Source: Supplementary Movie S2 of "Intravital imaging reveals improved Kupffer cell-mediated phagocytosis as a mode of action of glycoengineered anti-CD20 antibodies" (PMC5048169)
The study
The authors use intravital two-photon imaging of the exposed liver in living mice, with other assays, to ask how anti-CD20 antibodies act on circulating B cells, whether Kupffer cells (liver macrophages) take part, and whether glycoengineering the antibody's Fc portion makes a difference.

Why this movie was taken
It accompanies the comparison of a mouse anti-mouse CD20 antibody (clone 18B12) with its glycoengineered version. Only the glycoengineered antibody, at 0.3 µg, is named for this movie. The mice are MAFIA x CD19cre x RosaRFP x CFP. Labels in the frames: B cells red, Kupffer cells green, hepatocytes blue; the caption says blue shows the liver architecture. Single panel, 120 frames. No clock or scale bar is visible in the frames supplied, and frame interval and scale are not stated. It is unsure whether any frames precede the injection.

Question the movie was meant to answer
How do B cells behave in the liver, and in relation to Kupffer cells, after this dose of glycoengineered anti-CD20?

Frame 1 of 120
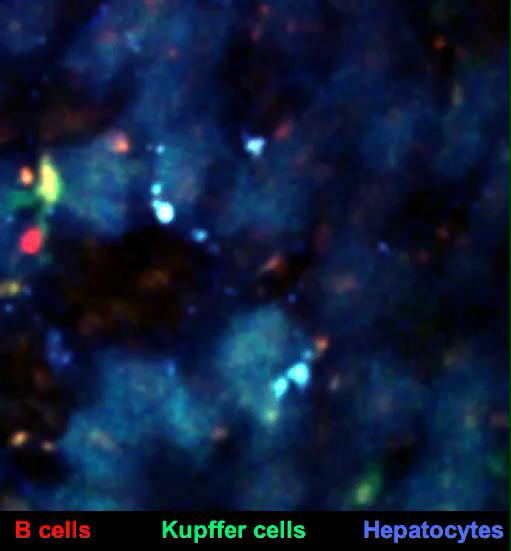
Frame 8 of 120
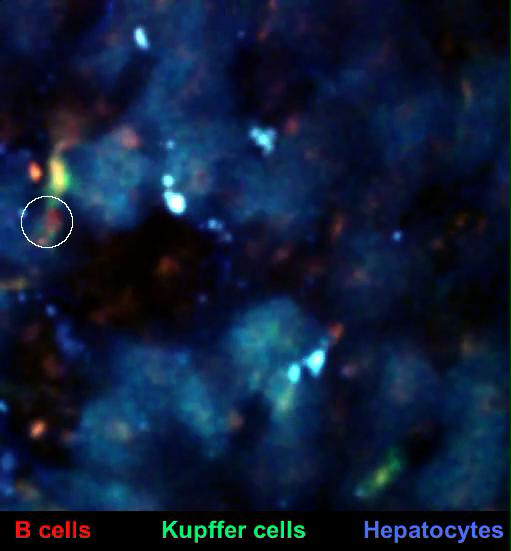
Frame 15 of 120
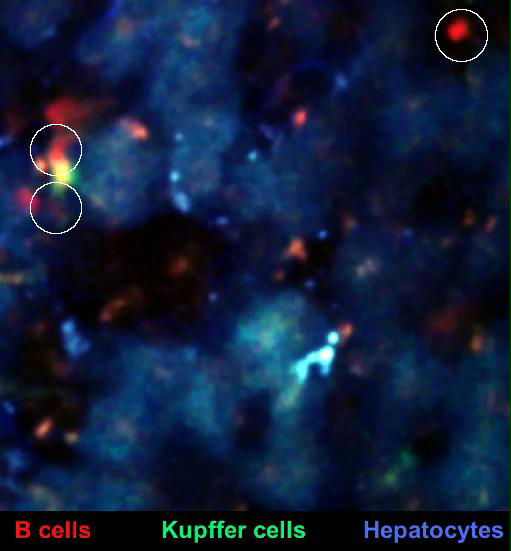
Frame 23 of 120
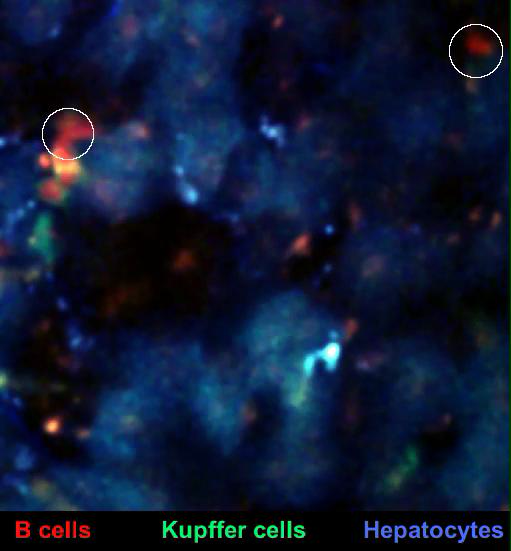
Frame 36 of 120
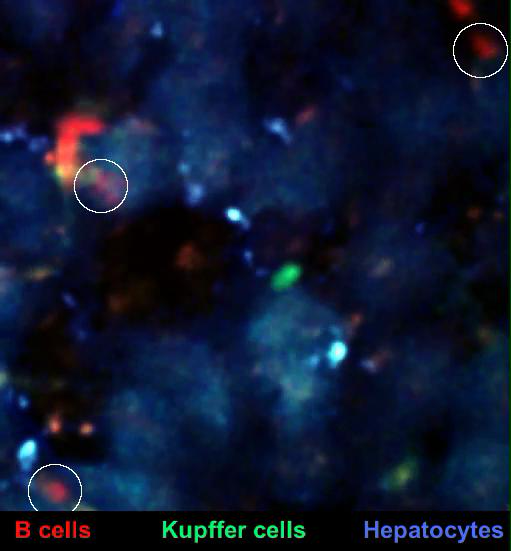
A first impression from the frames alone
The first captured B cell loses RFP within a few frames, while later ones keep it for tens of frames at the same site. Seen: the first B cell is compact and bright at frame 4 and a mottled remnant by frames 7–8. The B cells of the later cluster stay strongly RFP-positive to about frame 90 before pure RFP shrinks. Known: macrophage phagocytic capacity can be limited after a meal. Inference: the macrophage may process one cell quickly, then only tether later arrivals until capacity returns. Other options are that the first cell was already dying or nearly engulfed, carried more antibody, or simply left the focal plane.

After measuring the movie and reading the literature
First captured B cell dims; later ones stay red
One antibody-targeted B cell held by a liver macrophage dimmed suddenly while later cells at the same spot stayed red, but the dim cell partly brightened again and other cells did not follow any clear order rule, so the movie does not show a macrophage slowing down after its first meal.

What cannot be tested comes first. The movie is one plane with no stated frame interval and no viability or acid-sensitive label, and its later cells are merged and clipped in red. Whether those cells were eaten or merely held, the heart of the proposed mechanism, cannot be decided.

What is seen: the first B cell lies by a Kupffer cell, and a green arm cups it from frame 2. Between frames 5 and 6 its compact red excess falls from 195 to 93, then to 52 at frame 9, while the Kupffer cell and a neighbouring spot hold their brightness. So the drop is real and belongs to this one cell.

It is not a clean loss. A dim red body stays in the authors' circle, moves toward the macrophage and brightens 2.4-fold by frame 13. Destruction alone does not explain that; a change of depth could. But measurements also cut the other way: in a wide circle the rebound is only 1.5-fold and never regains frames 6-7, and the remnant did not flicker with the Kupffer body. Some true loss of RFP remains quite possible.

The order rule, first cell fast and later cells slow, has little support. At three other sites, 0 of 3 first arrivals show a sustained fall below half within ten frames; yet two of them lose about half at least briefly, so they are not simply stable. The single later arrival that can be separated, at the right edge, is gone within ten frames. Contact with a Kupffer cell is faint at the top-right and bottom-left sites, which weakens them as controls.

Movie S3 offers one macrophage taking three cells. The first two are coated within one frame; the third takes longer. Thus 1 of 2 later cells is slower: a hint, from one macrophage and another label. S1 shows a further cell accepted beside an earlier one; S4 cannot test order.

The paper shows engulfment at this dose in fixed sections (Fig 3 and Supplementary Fig 3) and variable contact-to-engulfment times with another antibody (Fig 4E), not meal order. Fatigue after antibody-driven feeding is established in vitro, as is one macrophage eating five targets in 15 minutes. I conclude that this is known phagocytosis with one conspicuous dimming event, whose cause, depth or partial loss, is open.

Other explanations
(a) Real partial RFP loss by leak, lysis or fragmentation of a dying or more antibody-coated cell: 30%. For: red-selective one-frame step, mottled look, brightness never regained. Against: compact red rises 2.4-fold after its low.
(b) Macrophage saturated by one meal and tethering later cells: 5%. For: known in vitro loss of capacity; S3's third cell coated more slowly (1 of 2 later cells). Against: S3's second cell coated within one frame (1 of 2); 0 of 3 other first arrivals in S2 show a sustained fast fall; the 1 separable later arrival fades fast. The decisive test, tethered versus engulfed in the S2 cluster, cannot be done.
(c) Original cell left and another dim cell entered the circle: 8%; identity rests on the authors' circle.
(d) Global gain, bleaching or splice: 2%; neighbours steady, no frame jump. Clipping does inflate the cluster's apparent stability.

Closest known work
PMC13111440 (opened, passages): nearest to the proposed mechanism; macrophages fed antibody-coated targets lose >90% of Fc-receptor phagocytosis on rechallenge for 24-48 h, in vitro, with many targets. Left as new: an in vivo, single-macrophage, minutes-scale case, which this movie does not establish. PMC4622648 (opened, passages): one macrophage ate 5 antibody-coated Daudi cells in about 15 min, against saturation by one cell. PMC5048169 (opened): source, same phagocytosis, no order analysis. PMC13264185 (search entry only): antibody-driven hypophagia. The group's earlier Kupffer imaging (ref 5) and a remembered later paper on phagocytosis bottlenecks were not found: unverified leads.

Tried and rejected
Global gain, splice or duplicate frames: rejected. Remnant/Kupffer synchronous flicker as proof of focus change: came out null. Red-minus-green rebound of 4.5-fold: replaced by the compact raw-red 2.4-fold and wide-circle 1.5-fold. Per-cell decay inside the S2 cluster: fails, trackers hop and pixels clip. First S3 measurement in a check used wrong coordinates, replaced by a check. My earlier statement that the other first-caught cells simply stay red was too strong and is narrowed.

